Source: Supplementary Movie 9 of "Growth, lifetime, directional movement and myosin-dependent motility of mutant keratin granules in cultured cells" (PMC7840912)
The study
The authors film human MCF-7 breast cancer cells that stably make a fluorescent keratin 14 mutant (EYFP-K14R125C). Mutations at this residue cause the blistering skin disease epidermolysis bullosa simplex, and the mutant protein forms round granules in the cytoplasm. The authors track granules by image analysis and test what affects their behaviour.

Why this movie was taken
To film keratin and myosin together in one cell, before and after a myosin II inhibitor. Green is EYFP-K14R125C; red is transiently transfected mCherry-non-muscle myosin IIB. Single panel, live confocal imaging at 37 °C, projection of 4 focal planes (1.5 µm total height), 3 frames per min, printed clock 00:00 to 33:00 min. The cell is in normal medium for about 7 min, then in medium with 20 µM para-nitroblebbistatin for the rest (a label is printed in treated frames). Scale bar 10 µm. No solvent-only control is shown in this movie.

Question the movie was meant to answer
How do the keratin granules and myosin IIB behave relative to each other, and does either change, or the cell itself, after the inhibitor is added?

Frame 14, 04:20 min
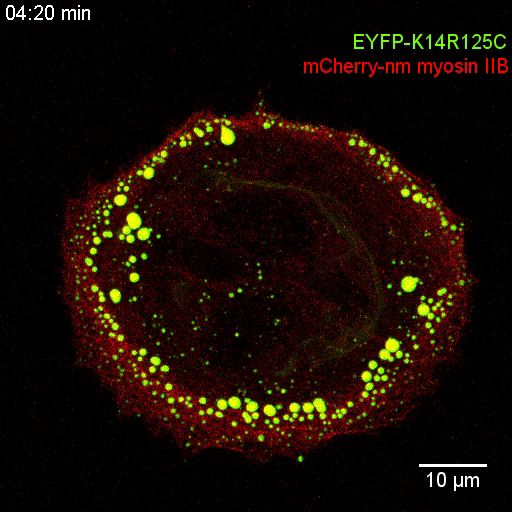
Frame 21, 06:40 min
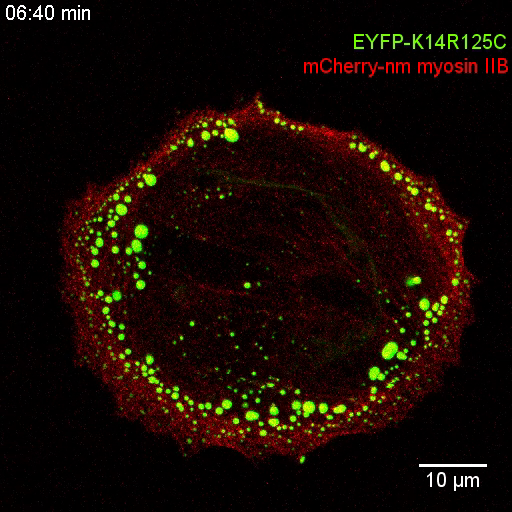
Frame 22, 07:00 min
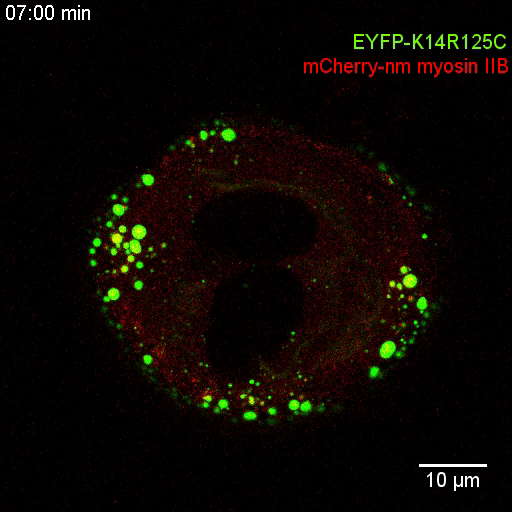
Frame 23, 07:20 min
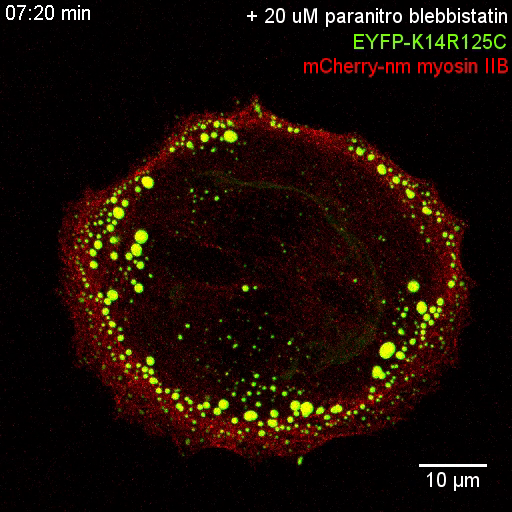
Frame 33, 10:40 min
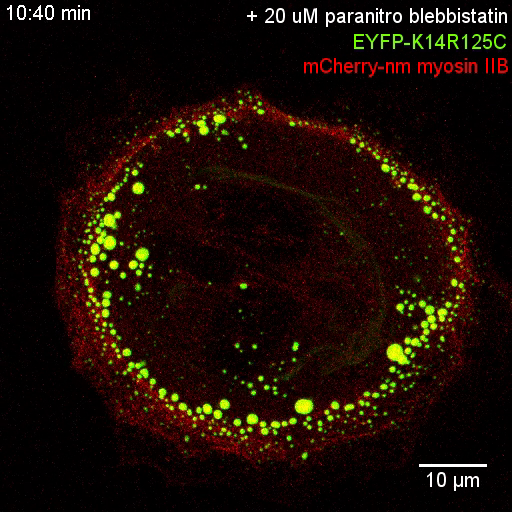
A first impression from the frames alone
A granule that seemed to dissolve may have risen out of the imaged planes and come back. Seen: a faint diffuse patch lies beside the left cluster at 06:20. At 07:00, when higher planes are imaged, a bright granule sits at nearly the same place. At 07:20 and 08:20 the patch is dim again, and by 09:20 a bright granule occupies the spot, having shifted together with its neighbours. This weakens my Note 2 reading of disassembly there. Inference: granules may travel vertically as well as inward, and a sphere leaving a 1.5 µm slab would also shrink and then dim, so some inner-rim losses may be climbing. Against this as the general rule, the higher level at 07:00 shows no crowd of large granules inside the belt.

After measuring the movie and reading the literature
A blurred granule sat above the imaged slice
In one cell, one faint patch near the inner edge of the keratin granule belt was very probably a whole granule lying above the thin imaged slice that later came into view, while a neighbour that shrank away was not found one level higher.

The deciding test, a whole-height stack, cannot be run: only projections are released. What follows rests on one patch in one cell, and height is inferred.

Mutant keratin granules form at the cell edge, ride inward and vanish where the thin skirt of the cell meets its thick body. The paper reads the loss as disassembly. Could one apparent loss be a granule lying above a 1.5 um slab?

Seen: a diffuse patch beside the left cluster, a halo from about frame 8 and isolated from frame 17. The medium change then moves the focus. Frame 21 shows basal stress fibres and the patch nearly disappears; frame 22 shows the nuclei and a saturated granule stands there; afterwards the patch is blurred again. From frame 25 to 28 it can be followed into a sharp granule of about 1 um2. An intact granule above the slab explains this best (about 85%). Its width agrees, but does not prove it, because a granule that dissolved nearby was also wide while still bright.

'Risen out and come back' goes too far. No frame shows this granule sharp and then leaving. Why it came into view is untested: granule descent, cell thinning and focus settling all remain. Mean signal dips and recovers over those minutes, yet another granule on the right fades meanwhile.

As a general account of losses, climbing does poorly. A large granule about 5 um away shrinks to nothing by frame 21, and the higher frame 22 is empty there. Seventeen of 19 vanish sites are empty in frame 22, and the other two are also filled before and after. This count is limited. Only eight sites ended shortly before (frames 16-21; seven empty), the tracks were automatic, and frame 22 is one height showing 18 of 27 large granules. Two observations point the other way. The right-hand granule B was larger in the higher frame than in the slab either side, so some shrinkage can be partial exit. Another granule turned diffuse at frame 63 with no higher frame to test it.

None of four other movies gave a confirmed second case, and of four wide patches fitted here only one became sharp. The nearest other paper opened, a 2D model, has no height. This is the ordinary limit of a thin projection and a modest caution for reading the movie.

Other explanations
1. The granule dissolved and a different one took its place (about 10%). For: crowded belt, 20 s sampling, neighbour at f23-24. Against: bright at f22 between dim frames; continuous path f25-28.
2. Focus settling after the medium change brought a still granule into view (about 35% as main cause of the appearance). For: f21/f22 jump, mean dip and recovery. Against: patch blurred before the change; B fades meanwhile.
3. Real relative vertical movement, by the granule or by the cell thinning (about 50%). For: local change during drug spreading. Against: no z-stack, no solvent control, n=1.
4. Shrinking granules generally climb out (about 10%). For: B is larger at the higher f22 (160 px) than at f21 (96) or f23 (113), so part lay above the slab; a wide patch follows near B at f34-37 (sigma 2.1-2.9; f33 fits only 1.3); a granule near (408,329) turns diffuse by eye at f63, with no higher frame to test it. Against: A, and 17 of 19 empty sites. Limits of that count: automatic tracks not checked one by one, some outside the inner rim; sites not motion-corrected; 10 of 19 ended at least 3 min before f22, so could have dissolved aloft; f22 is one height.

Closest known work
PMC7840912 (source; opened by passages and Methods): same cells; reports inner-rim shrinkage and loss as disassembly; not seen to report vertical exit. PMC7177522 (opened, passages): nearest other paper; a 2D model of K14 R125P keratin in which particles disassemble as they move inward; no height. PMC8979585 (not opened): commentary on 3D keratin network mapping. PMC5943362 (not opened): focus control in time-lapse microscopy. Searches in checks returned nothing on vertical travel of keratin granules, but cover only titles and abstracts. What is left as new is one worked example of an ordinary thin-slab limit; out-of-plane loss is established knowledge.

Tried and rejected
Broad-blob detector: missed the known patch in f17, f19 and f20 and picked up the keratin arc; its counts are not used. First sudden-appearance test missed the known case; rebuilt at threshold 190 it finds it among 6 hits. Of the others, f74 and f49 look like merging or motion by eye; f23 (239,113), f25 (249,108) and f25 (263,113) were not resolved. The 83 sudden losses mix dissolving, motion and merging and are not interpreted. Peak counts and the nucleus/cytoplasm ratio are confounded by cell spreading. Sensitivity of f22 is limited: it shows 33 of 90 f21 granules of at least 0.4 um2, 26 of 45 of at least 0.9, and 18 of 27 of at least 1.5. Only the patch (104 px at f22 versus 22 at f21) and B positively show that f22 reveals raised granules.

